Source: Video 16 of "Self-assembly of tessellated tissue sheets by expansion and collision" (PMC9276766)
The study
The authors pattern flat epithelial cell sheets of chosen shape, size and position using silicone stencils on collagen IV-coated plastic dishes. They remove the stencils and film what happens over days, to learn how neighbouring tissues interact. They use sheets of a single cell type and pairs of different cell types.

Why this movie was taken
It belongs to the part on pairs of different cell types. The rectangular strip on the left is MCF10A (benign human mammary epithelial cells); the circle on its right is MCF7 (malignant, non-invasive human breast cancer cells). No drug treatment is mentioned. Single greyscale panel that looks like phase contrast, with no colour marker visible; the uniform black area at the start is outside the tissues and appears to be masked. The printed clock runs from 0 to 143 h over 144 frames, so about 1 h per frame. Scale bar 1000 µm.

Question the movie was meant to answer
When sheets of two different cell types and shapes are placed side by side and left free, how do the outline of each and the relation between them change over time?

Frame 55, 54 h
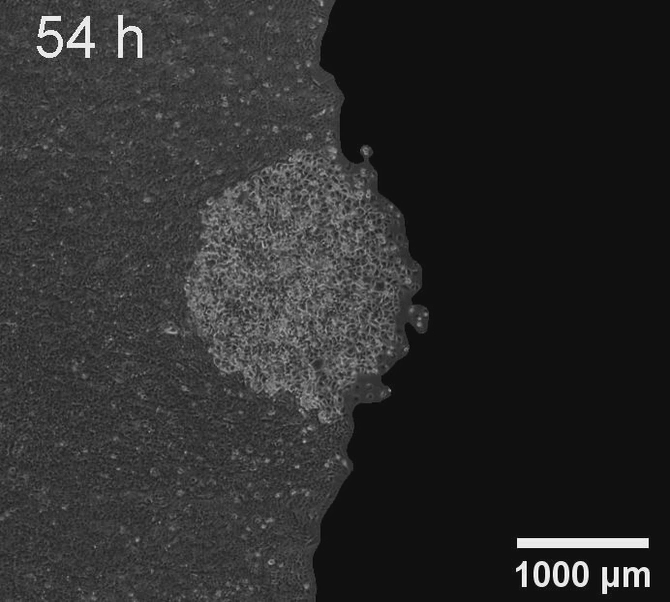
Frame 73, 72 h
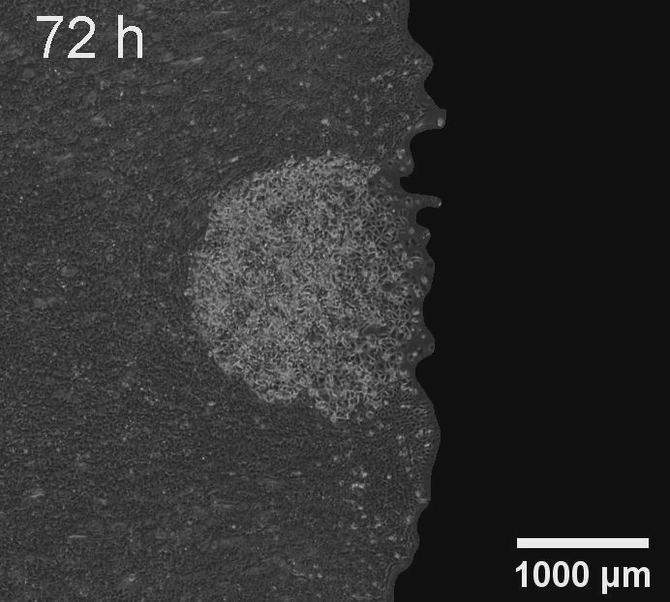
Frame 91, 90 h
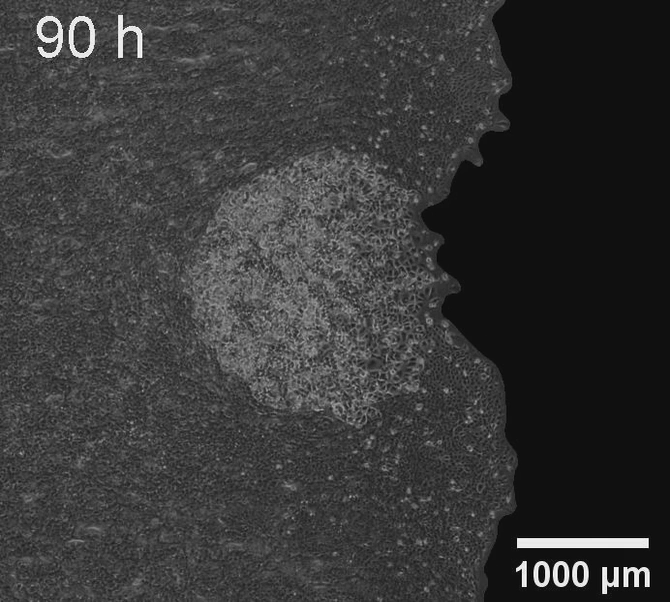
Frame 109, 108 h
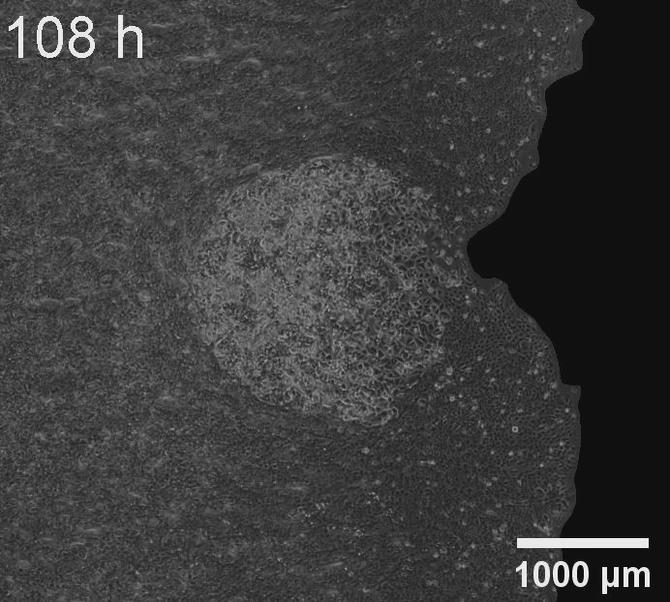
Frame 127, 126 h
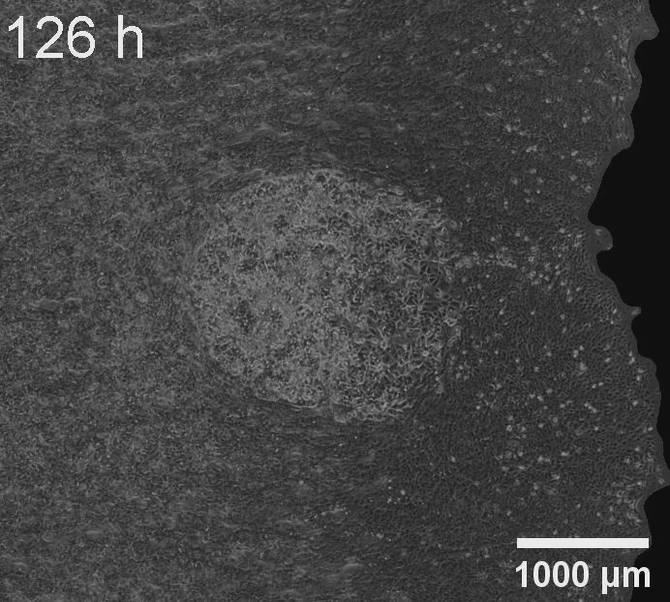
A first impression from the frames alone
A uniform MCF7 disc becomes polarised, compact behind and loose in front. MCF7 texture is nearly even at 0-36 h. From about 54-72 h cells near the contacted side become fine-grained while cells on the open side look larger, with open outlines. The contrast is strongest around 85-110 h and fainter by 143 h. The rear border barely moves, so bulk compression by MCF10A is not the obvious cause. Division in confined space behind, stretch by passing MCF10A at the front corners, or loss of contact inhibition at the free side could each produce it. Contact with a benign epithelium may therefore impose a front-rear axis on a tumour sheet without displacing it.

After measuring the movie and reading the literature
Touched side of tumour sheet packs, free side spreads
In two filmed sheets of breast cancer cells, the side met by benign breast cells became more tightly packed while the untouched side stayed loose; two benign sheets meeting each other showed a similar one-sided pattern in their dye, so a special benign-on-tumour effect is not needed to explain it.

What could not be tested comes first: no movie shows an MCF7 disc left alone, and no nuclei or cell-cycle marker were imaged. The claim rests on one disc and one rectangle.

The MCF7 disc does become lopsided (1 of 1). Its texture is even at first; later cells near the MCF10A strip look fine and hazy, and those at the open side large and outlined. The free/contacted texture ratio is 0.99-1.01 to 54 h, then 1.04-1.07, against 0.98-1.02 in the perpendicular direction. It exceeds 1 in 2 of 5 bands early and 5 of 5 later; counts agree in 4 of 5. The ratio does not vanish by 143 h.

Video 15 repeats it with resolved cells. Count asymmetry goes from 5 of 9 to 9 of 9 bands after contact, dye from 2 of 9 to 8 of 9. The rise begins within hours of contact. The contacted strip becomes as dense as the tissue centre and the free strip stays loose. Contact thus seems to abolish one of two loose margins, not to create a special compact rear.

How it does so is less settled. In the disc, the rear hardly expands after 40 h (0.1-0.3 %/h) while the mid-front expands by 0.7-1.0 %/h, more than the corners passed by MCF10A. That supports unequal spreading. Two results complicate it. Just after contact the disc's rear contracts, and in Video 15 the contacted edge is pushed in by 63 um before returning. Also, interior flow in Video 15 does not differ clearly between sides when the asymmetry arises; the free-side excess comes later. A brief squeeze therefore probably starts the packing, and the reader's dismissal of compression is too strong. A lasting squeeze is not needed, since the asymmetry remains after the edge has returned. Filling by division is inferred.

The pattern needs no benign-on-tumour signal: both of two MCF10A tissues meeting each other develop a 2.2-3.7-fold contact-to-free dye difference in 10 of 10 bands. This is dye, not density. The paper's MDCK density plots show the same grading (Fig. 2f), and its MCF7 velocity plot shows flow towards the free side (Fig. 6f). Free discs with dense cores and spreading margins are known.

So the observation stands, and the interpretation holds in part: contact is followed by a front-rear packing axis with little net displacement. I rate it a new case of a known kind. Rear multilayering or intruding MCF10A in Video 16 is not excluded.

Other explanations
1. Brief compression of the margin by arriving MCF10A as the main cause: FOR: Video 15 contact edge moves inward by 63 um (frames 41-81) while tissue 10% in moves outward, exactly as counts and dye rise; Video 16 rear divergence is negative in frames 16-40. AGAINST: the Video 15 edge returns to its start by frame 131 and the asymmetry stays at 1.3; Video 16 texture diverges only after the rear border is static. Part of the apparent inward move may be the thin dim margin dropping below threshold. 20%.
2. Height, multilayering, focus or MCF10A intrusion: the rear becomes hazy, and this cannot be excluded in Video 16. Against as sole cause: resolved cells, counts and dye in Video 15. 10%.
3. Stretch by MCF10A passing the front corners: divergence is highest at mid-front, but corner vectors are few. 2%.
4. Special benign-on-tumour signal: not needed given 2 of 2 homotypic MCF10A tissues and the MDCK plots; a quantitative heterotypic extra is untested. 2%.
5. Uneven seeding or illumination: pre-contact ratio near 1, though single Video 15 bands range 0.82-1.31 before contact. 1%.

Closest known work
Nearest: PMC9276766 (source, opened): contact-to-free density grading in homotypic MDCK pairs (Fig. 2f) and MCF7 flow after MCF10A contact (Fig. 6f). Left as new: the same kind of grading in MCF7 after heterotypic contact, its timing, and its persistence.
PMC7498264 (opened, passages): free MDCK discs with outward-moving edge zone and, in large tissues, a dense quiescent core; flow plus proliferation recapitulates main density features. Same ingredients; symmetric, no neighbour, different cells.
PMC4831833 (opened, passages): MCF7 shapes released from stencils are dense at release and spread from their borders; no neighbour tissue.
PMC9577106 (abstract opening only, not opened): applied compression of benign and cancer monolayers.
Searches found no report of one-sided contact grading MCF7 packing; the search covers titles and abstracts only.

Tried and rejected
My first reading, that the contacted MCF7 edge moves only outward, was wrong: it moves inward 63 um first, then back. The first frame windows after contact were left out of the divergence sum; they are negative in the rear and are now reported. Local-std masks leaked into debris and were smoothed. Checks returned no output and are unused. Metric control: Video 15 downsampled to Video 16 scale shows the wavelength ratio reaching about 1.06 only at frames 130-141, counts earlier (0.86 at frame 90), so the 54-72 h onset in Video 16 is partly low sensitivity. Minima mark most cells but also some bare gaps. Minima in Video 13 did not discriminate, so a density difference there is not shown, only dye. Dye is displayed 8-bit data; division and spreading both dim it by the authors' account. Strip labels printed in a check are reversed for both tissues.

